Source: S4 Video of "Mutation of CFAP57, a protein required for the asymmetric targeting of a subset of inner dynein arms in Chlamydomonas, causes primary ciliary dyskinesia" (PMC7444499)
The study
The authors study CFAP57 in human airway cells and in the green alga Chlamydomonas. In one part they use lentiviral shRNA to lower CFAP57 in primary human tracheobronchial epithelial cells (hTEC), differentiated into ciliated cells at an air-liquid interface, and examine ciliary beating.

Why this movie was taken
By its caption, it is the control for the knockdown: hTEC given a non-targeted shRNA, slowed to 1/10 of normal speed. The main text instead cites S3 and S4 Videos as CFAP57-silenced cells and S5 and S6 as controls, so the treatment is not fully certain. It is a single greyscale transmitted-light view with no fluorescent marker shown; the black side bars are not part of the image. For waveform analysis, cells were lifted off their membranes and imaged on slides. The methods give 120 frames/s for beat frequency and 200 frames/s for high-resolution waveform videos; which applies here is not stated. No clock or scale bar is visible in the two frames supplied.

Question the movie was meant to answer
How do the cilia of these cells move during a beat, and what shape do they take?

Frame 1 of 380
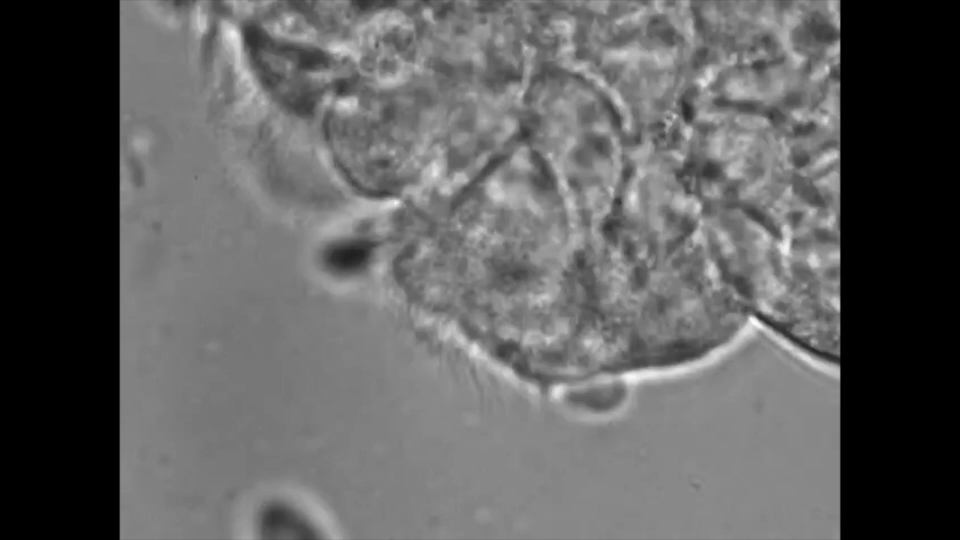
These are human airway epithelial cells, lifted from their membrane as a sheet, and the multiciliated cells among them carry the motile cilia under study. Each such cell normally bears a couple of hundred cilia on its apical surface, each anchored by a basal body and built around a 9+2 axoneme. Dynein arms slide neighbouring doublet microtubules, and structural links turn that sliding into bending: a fairly straight, fast effective stroke, then a curled recovery stroke close to the cell. In intact airways, coordinated beating moves mucus. In cilia generally, outer arm dyneins mainly set beat frequency, while inner arms and their regulators shape the bend (PMC6208767), so loss of an axonemal protein such as CFAP57 could alter waveform without stopping motion. This movie is captioned as the non-targeted control, though the main text leaves that uncertain.

Here the sheet holds together, with cell borders still distinct. Fine cilia project from the lower-left free edge of the lowest cell, seen in profile, and a fainter fringe lies along the upper-left margin. The smooth edge farther right shows no cilia at this instant. It could be a non-ciliated or non-apical face, but cilia lying flat, or above or below this plane, would also be missed. The cilia look slender and slightly curved, but one still frame cannot reveal stroke phase, or even whether they beat.

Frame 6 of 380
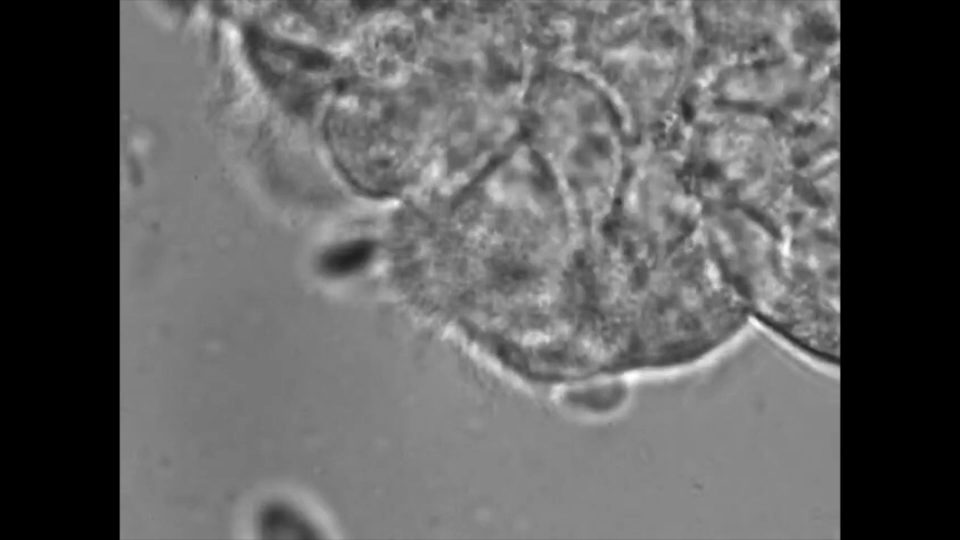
The cilia of the lowest cell are motile. Over these few frames their shafts swing, while the cell borders hold still, so the movement comes from the axonemes and not from drift of the sheet. The cilia first stand out from the free edge as slender, separate shafts; by the end they form a shorter, blurred fringe closer to the surface, and the cell's left corner has lost its crisp outline, probably as cilia sweep across it. The edge changes by a similar amount at each new image, so the sweep is continuous; some frames simply repeat the one before.

Dynein-driven doublet sliding, turned into bending, probably produces this sweep. Shafts moving out of focus would also look shorter, so I cannot yet call it the effective or recovery stroke. The small dark body beside that corner tilts slightly at the same time, probably pushed by cilia or the fluid they move. Part of one sweep gives neither beat frequency nor full waveform.

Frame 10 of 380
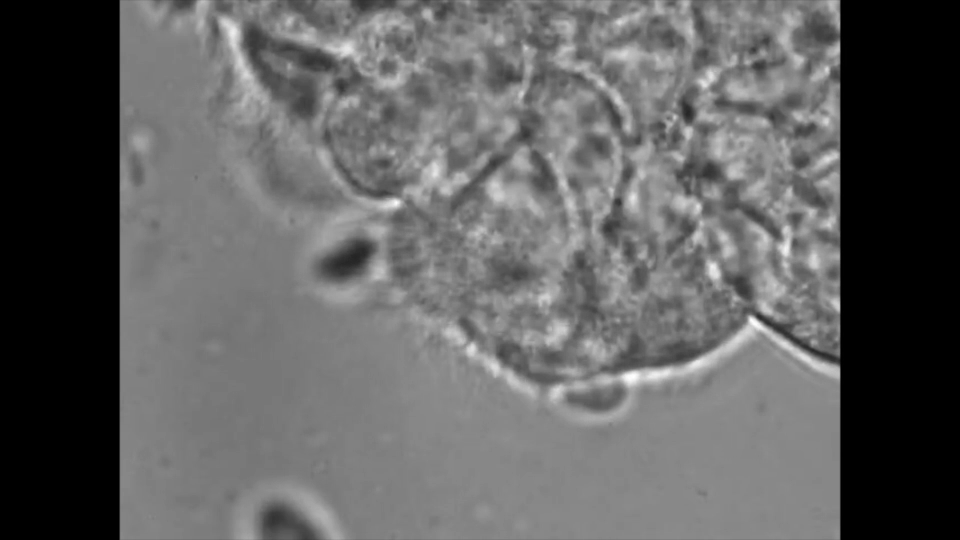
The cilia of the lowest cell keep sweeping to another point in their stroke, while the cell body beneath them stays still. Their fringe along the lower-left free edge, low at the start, becomes more uneven, with separate short shafts again visible. Fine parallel lines also stand out more clearly at the cell's left corner, probably cilia seen against the cell. The neighbouring dark body tilts steadily further, from about 22 to 31 degrees off horizontal, which fits a push from the cilia or the fluid they move.

The smooth edge farther right is not bare either: faint short shafts now project beneath it. That face therefore probably belongs to a ciliated cell whose cilia lie mostly out of this view. The change is spread through the interval, with only one frame repeating its neighbour, so dynein activity shows no pause. The positions sampled so far show motility, but do not separate effective from recovery stroke or test the waveform.

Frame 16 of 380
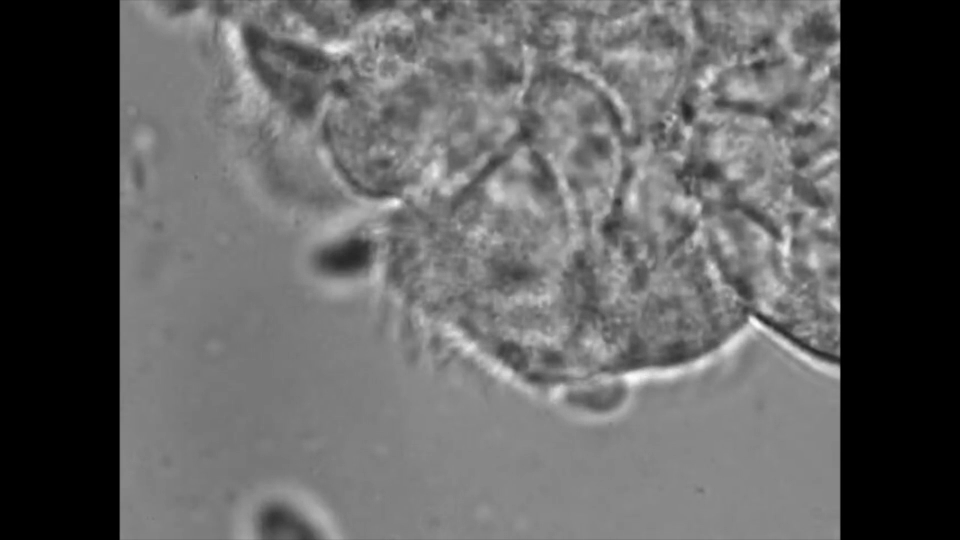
The cilia of the lowest cell swing out from their low position until long, nearly straight shafts stand clear of the lower-left free edge, slanting down and away from the cell. They extend in steps: the fringe lengthens a little at first, then shafts reach well out along the lower part of this edge, and finally those nearer the dark body are the most prominent while the lower part flattens. The cell body stays still, so the axonemes drive the change.

Long shafts are out again, but nearer the corner than at the opening, so the cilia have probably come round most of one beat and not yet all of it. The shift along the edge could reflect neighbouring cilia beating slightly out of phase, as in a metachronal wave, or the same shafts swinging toward the dark body. Straight shafts suit an effective stroke or its start, but one pass cannot settle that. The dark body rotates toward horizontal as shafts appear beside it, supporting a push from cilia or flow.

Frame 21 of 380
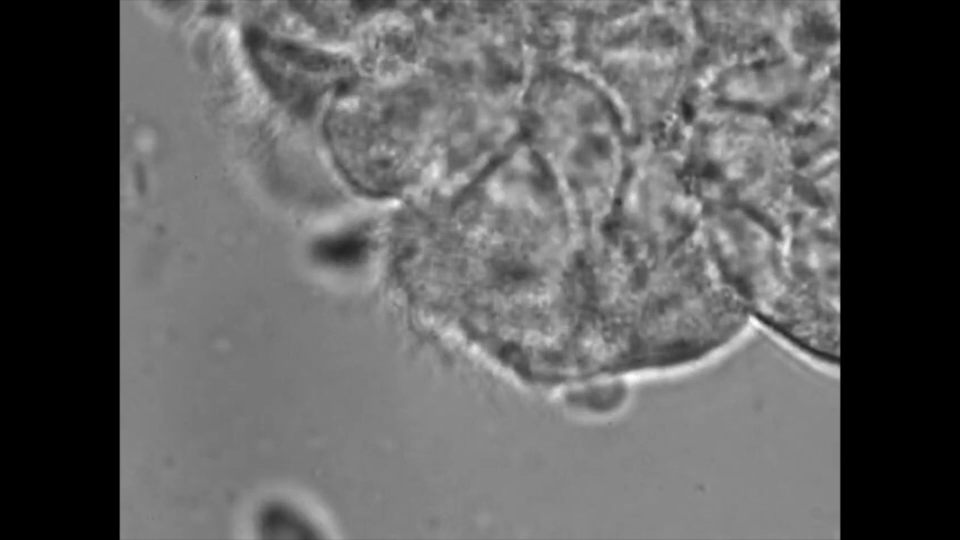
The cilia of the lowest cell swing back down near the corner after their extension, so this cell is beating repeatedly. The long, straight shafts beside the dark body shorten in steps and give way to a low, uneven fringe with small curved tips, while the cell borders stay put. Taken as a whole, the ciliated edge now resembles its opening state more than the low posture near frame 6, which suggests a cycle of roughly 20 movie frames. Without the playback rate, this gives no reliable beat frequency.

Bends forming along the axonemes, as dynein activity shifts among the doublets, probably fold the shafts toward the surface. That would suit the end of an effective stroke or the start of recovery, though tilting out of focus could also shorten them. The dark body continues its swing, lifting toward the upper cell and turning almost horizontal, so whatever pushes it is still acting as the neighbouring shafts withdraw. The fringe on the upper-left margin also changes, with fine shafts arching near its top, so cilia there are probably beating too.

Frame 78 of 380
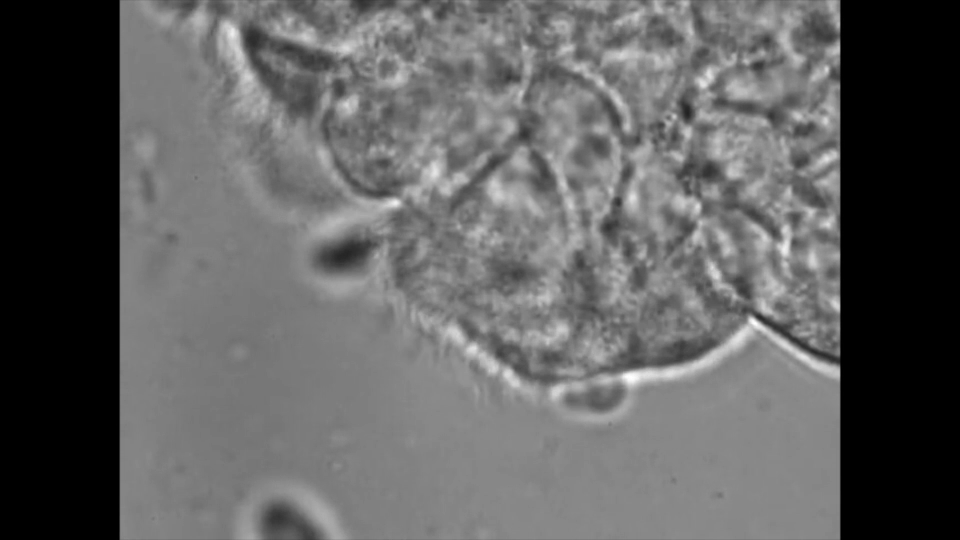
The cilia keep beating steadily, and the sheet is otherwise unchanged: cell borders hold their places, with no sign of detachment or ciliary arrest. The lowest cell's shafts again lengthen along the lower part of its ciliated edge, then stand out around the dark body at the corner, before returning to a short, fine fringe. This recurring order suggests a repeated sweep toward the corner or a phase lag between neighbouring cilia, with ATP-driven dyneins probably bending the axonemes the same way each time.

The dark body rocks from horizontal to slanted as shafts reach it, yet stays beside the cell after several beats, so it is probably attached or trapped rather than carried off. A full beat still takes close to 20 movie frames. Every third frame repeats its neighbour, as expected if 200 images per second were slowed tenfold and shown at 30 frames/s. That would give about 15 Hz, although neither rate is stated for this movie. Cilia beneath the smooth edge farther right also beat repeatedly, slightly faster, at 18 to 19 movie frames. Normal waveform is still unproven.

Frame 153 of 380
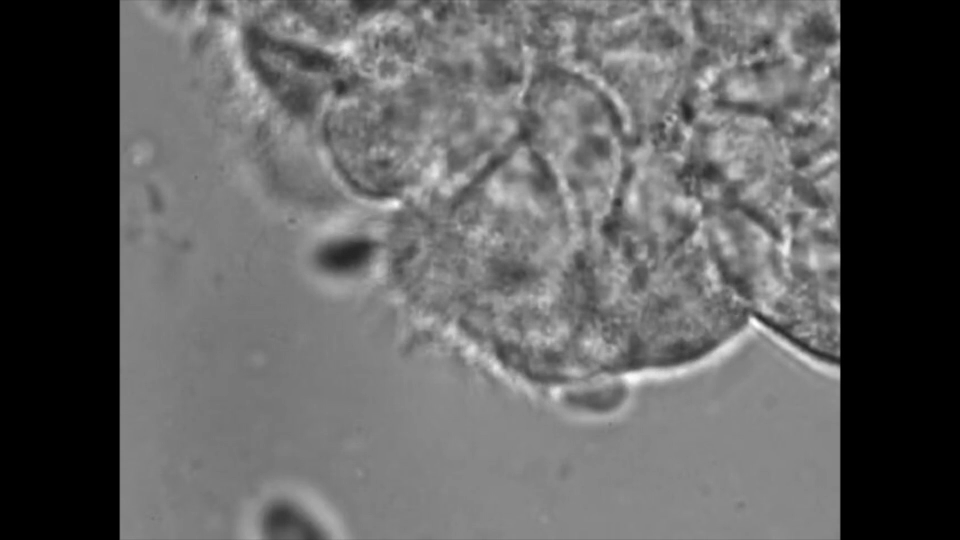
The cilia keep beating with the same pattern and almost the same pace, so their ATP supply and dynein-driven bending are probably being sustained well after the cells were lifted. In the latest cycle, the lowest cell's shafts flatten, reach out as long, slender shafts beside the dark body, then fold into a low fringe before standing up again along the lower edge. This again takes about 20 movie frames, with no visible slowing or arrest. Cell borders stay in place, so the sheet remains intact.

The rounded upper-left cell's corner alternates between bright and dark on a similar rhythm, probably because cilia sweep across it or tug that margin. Cilia at the top of the upper-left margin beat more slowly, about once per 31 movie frames, so ciliated cells of one sheet keep their own pace. The dark body swings widely in this cycle but barely moved around frames 80 to 105, while the cilia kept their pace, so its motion is a poor readout of the beat. Small particles in the fluid have shifted only slightly, so strong net flow is not evident in this plane. Steady rhythm alone does not show normal waveform.

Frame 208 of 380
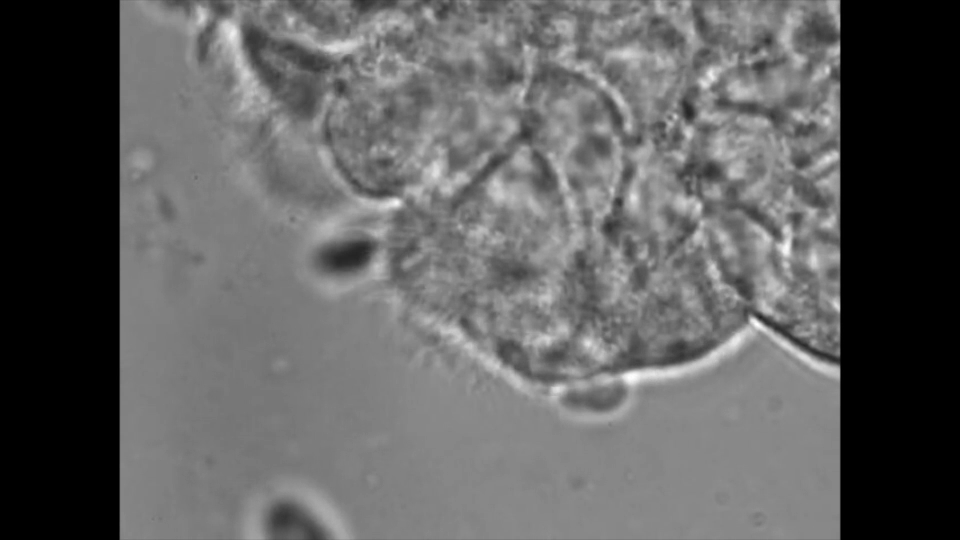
The cilia are holding a stable beat: after several more cycles the lowest cell shows no slowing or loss of active shafts, so its dyneins are probably still well supplied with ATP. Its fringe again goes from low to extended and back in about 20 movie frames. At the corner beside the dark body, fine parallel shafts cross the cell face, so these cilia probably arise partly on the surface facing us and are seen obliquely, which makes bend shape hard to judge. Inside the rounded upper-left cell's margin a bright spot comes and goes once per beat, probably from cilia crossing or tugging it.

The dark body still rocks in place. Small particles have drifted slowly along the ciliated edge toward the smooth edge. That could be cilia-driven flow, but particles far from the cilia move similarly, so bulk drift in the slide is at least as likely. The drift therefore cannot identify the effective stroke.

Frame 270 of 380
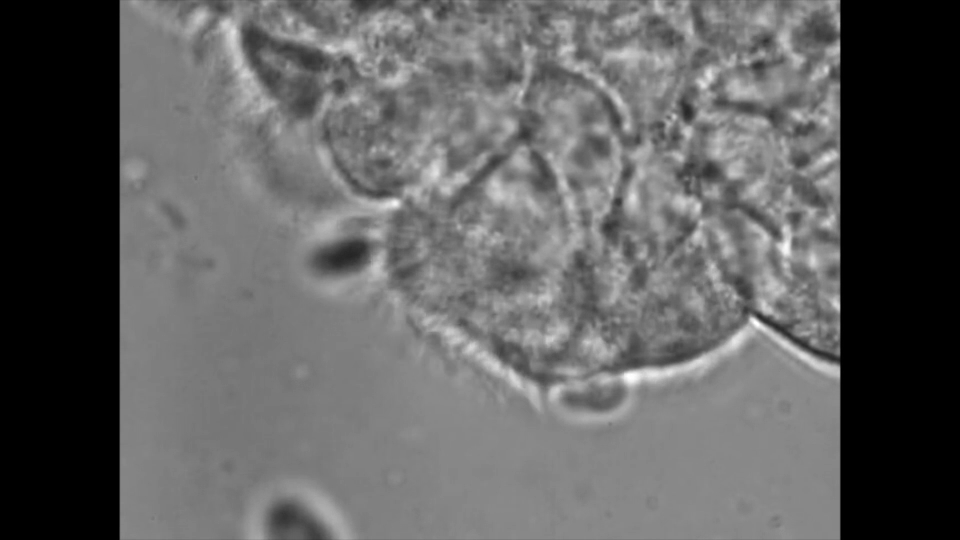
The cilia keep up the same beat, and the tissue does not visibly change: cell borders hold their places, and no ciliated region falls still. A cycle still takes about 20 movie frames, so dynein activity and its ATP supply are probably undiminished.

Within this cycle, the lowest cell's shafts lengthen along its lower edge, then reach out beneath the dark body, and finally arch over its far side as the lower-edge shafts stand up again. Different parts of the edge are therefore at different stroke phases. The lag is not fixed, however: cilia at the edge's lower end cycle in about 18.6 movie frames against about 20 near the dark body, and have gained roughly one whole beat since the start. That argues against a stable metachronal wave along this edge; two cells, or two loosely coupled patches, probably keep their own frequencies. In the rounded upper-left cell, the bright spot appears as shafts reach beneath the dark body, then spreads toward the margin and fades, more like a tuft of cilia crossing than a tugged membrane.

Small particles have drifted further past the ciliated edge, with similar shifts near it and far below, so bulk drift remains likely. Overlapping, oblique cilia still prevent tracing one full waveform.

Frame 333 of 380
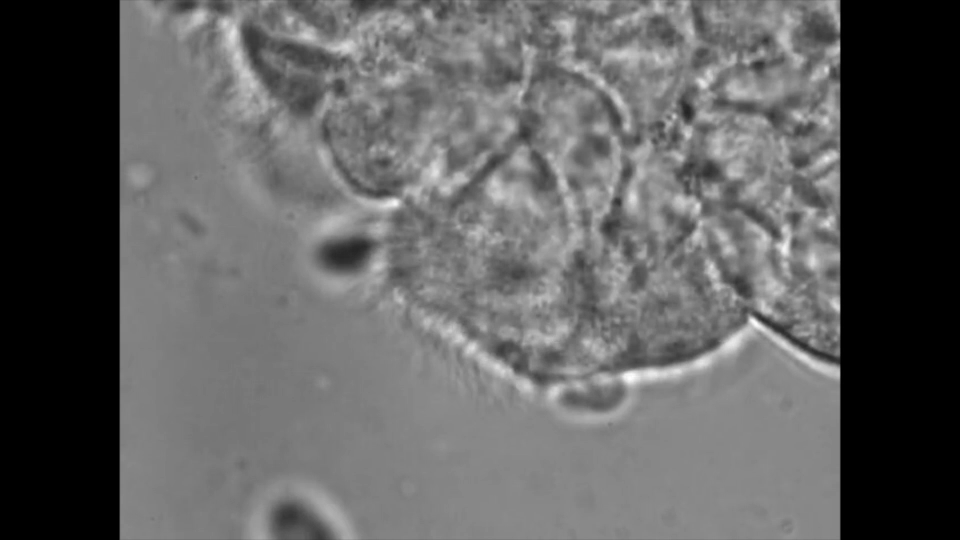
The cilia keep the same beat after about three more cycles, and the sheet shows no loss of contact, arrest or slowing. Dynein activity and its ATP supply therefore probably remain steady. The lowest cell's cilia return to nearly the same posture after about 20 movie frames, with shafts standing along the lower edge and the dark body slanted.

The bright tuft on the rounded upper-left cell follows an out-and-back path: it appears near the margin, lengthens inward as shafts arch beneath the dark body, then retreats and vanishes. This refines my last note, which described only its return to the margin. Cilia bending over that cell and swinging back would explain it, although the overlap hides which direction is the effective stroke.

Particles keep drifting the same way, but not equally far; one near the ciliated edge moved more than some distant ones. Cilia may add to bulk drift, but unknown particle depth leaves this open.

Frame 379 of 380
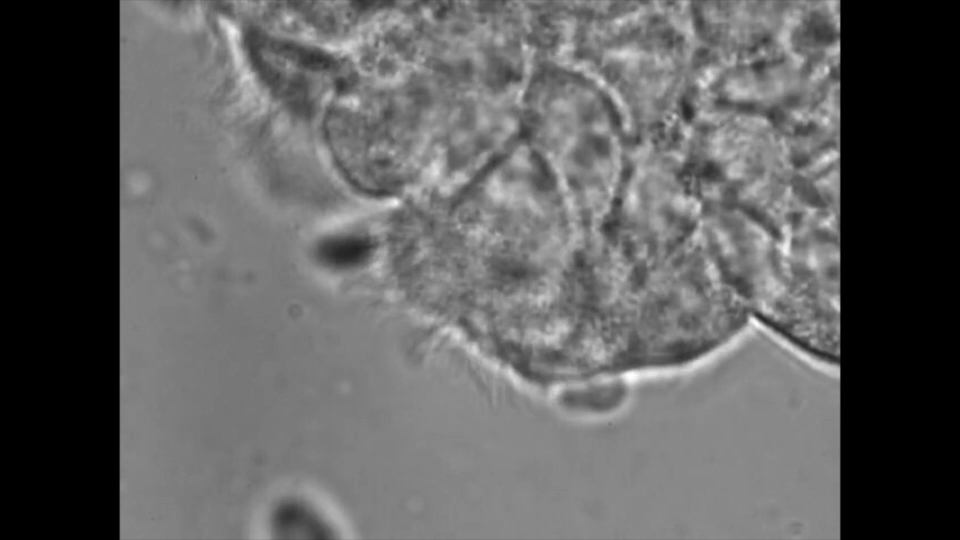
The cilia end the movie still beating at a cycle of about 20 movie frames, so dynein activity has lasted through roughly 19 beats with no visible arrest, slowing or loss of cell contact. In this last cycle the lowest cell's long shafts reach out beneath the dark body, withdraw to a low fringe, arch over the body's far side as lower-edge shafts rise again, and return to the reaching posture. Cilia at the edge's lower end have by now made over one beat more than those beside the body, so their phase relation drifts and the two groups are only loosely coupled.

The tuft on the rounded upper-left cell moves inward, swings to the margin, shows again as a fainter arc set farther back from the free edge, then returns by the margin to its inward position. It thus passes the margin twice per cycle of about 20 movie frames, at unequal spacing, as expected if the same cilia cross it once in each stroke and not if they beat twice as fast.

Particles drift by differing amounts and directions, so fluid transport stays unresolved. Cilia change from nearly straight to curved, but overlap and oblique viewing prevent assigning strokes or calling the waveform normal.

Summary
Motile cilia on these lifted human airway cells turn dynein-driven doublet sliding into bending, using ATP. The lowest cell beat from the first frames to the last: its shafts formed a low fringe by frame 6, stood out nearly straight by frame 16 and folded back near the corner by frame 21. This cycle recurred about every 20 movie frames, roughly 19 beats, without visible arrest or slowing. Every third frame is a repeat, as expected if 200 images per second were slowed tenfold and played at 30 frames/s; the beat would then be about 15 Hz, but neither rate is stated.

Beating was not uniform. Cilia at the lower end of that edge, and those beneath the smooth edge farther right, cycled in about 18.5 movie frames, and the top of the upper-left margin in about 31 (near 16 and 10 Hz on the same assumption). Cell borders held still, so axonemes and not tissue drift made the movement. The dark body's swings were large and regular until about frame 75, then uneven, with weak stretches such as frames 80–105 and 200–245. Particle drift never established cilia-driven transport.

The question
The movie answers this partly. The cilia sweep repeatedly between a short fringe near the surface (frame 6) and long, extended shafts (frames 16 and 379). Their shape changes from slender and nearly straight to curved or arching (frames 270 and 379), as expected of bending axonemes. Overlap and oblique viewing prevent following one cilium through a beat, so I cannot assign effective and recovery strokes or measure bend and amplitude. Motility is clear, but normal waveform is not shown. S3 Video is the same recording at normal speed, so it adds no second control. In S6 Video, captioned as CFAP57-silenced, much of the edge repeats every 30–37 movie frames and some every 18. One sheet of each, with a similarly slow cell here and an uncertain treatment label, cannot establish a CFAP57 effect.

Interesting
1. The lowest cell's edge holds two rhythms. Its lower end gained more than one beat on the corner during the movie, so the lag between them drifts and is not a fixed metachronal wave. The lower end may belong to another cell, or patches of one cell may be loosely coupled. I am confident of the drift, not its cause. A membrane label with per-cilium tracking, repeated in more viscous medium, would test these explanations.

2. The upper-left tuft passes its margin twice per cycle of about 20 movie frames, mostly at alternating gaps of 12 and 8. The same cilia probably cross the view once in each stroke; a doubled beat rate would make successive crossings alike. I am fairly sure of the rhythm, less of which stroke is which, because overlap is heavy. High-speed imaging at several focal depths would show it.

3. The dark body's rocking varies while the nearby cilia keep their pace. It may be loosely tethered, perhaps by mucus, so that contact with cilia changes, or ciliary force may vary. I am confident of the uneven motion but not its cause. Mucin staining, or tracking attached beads alongside ciliary amplitude before and after a mucolytic wash, would test this.

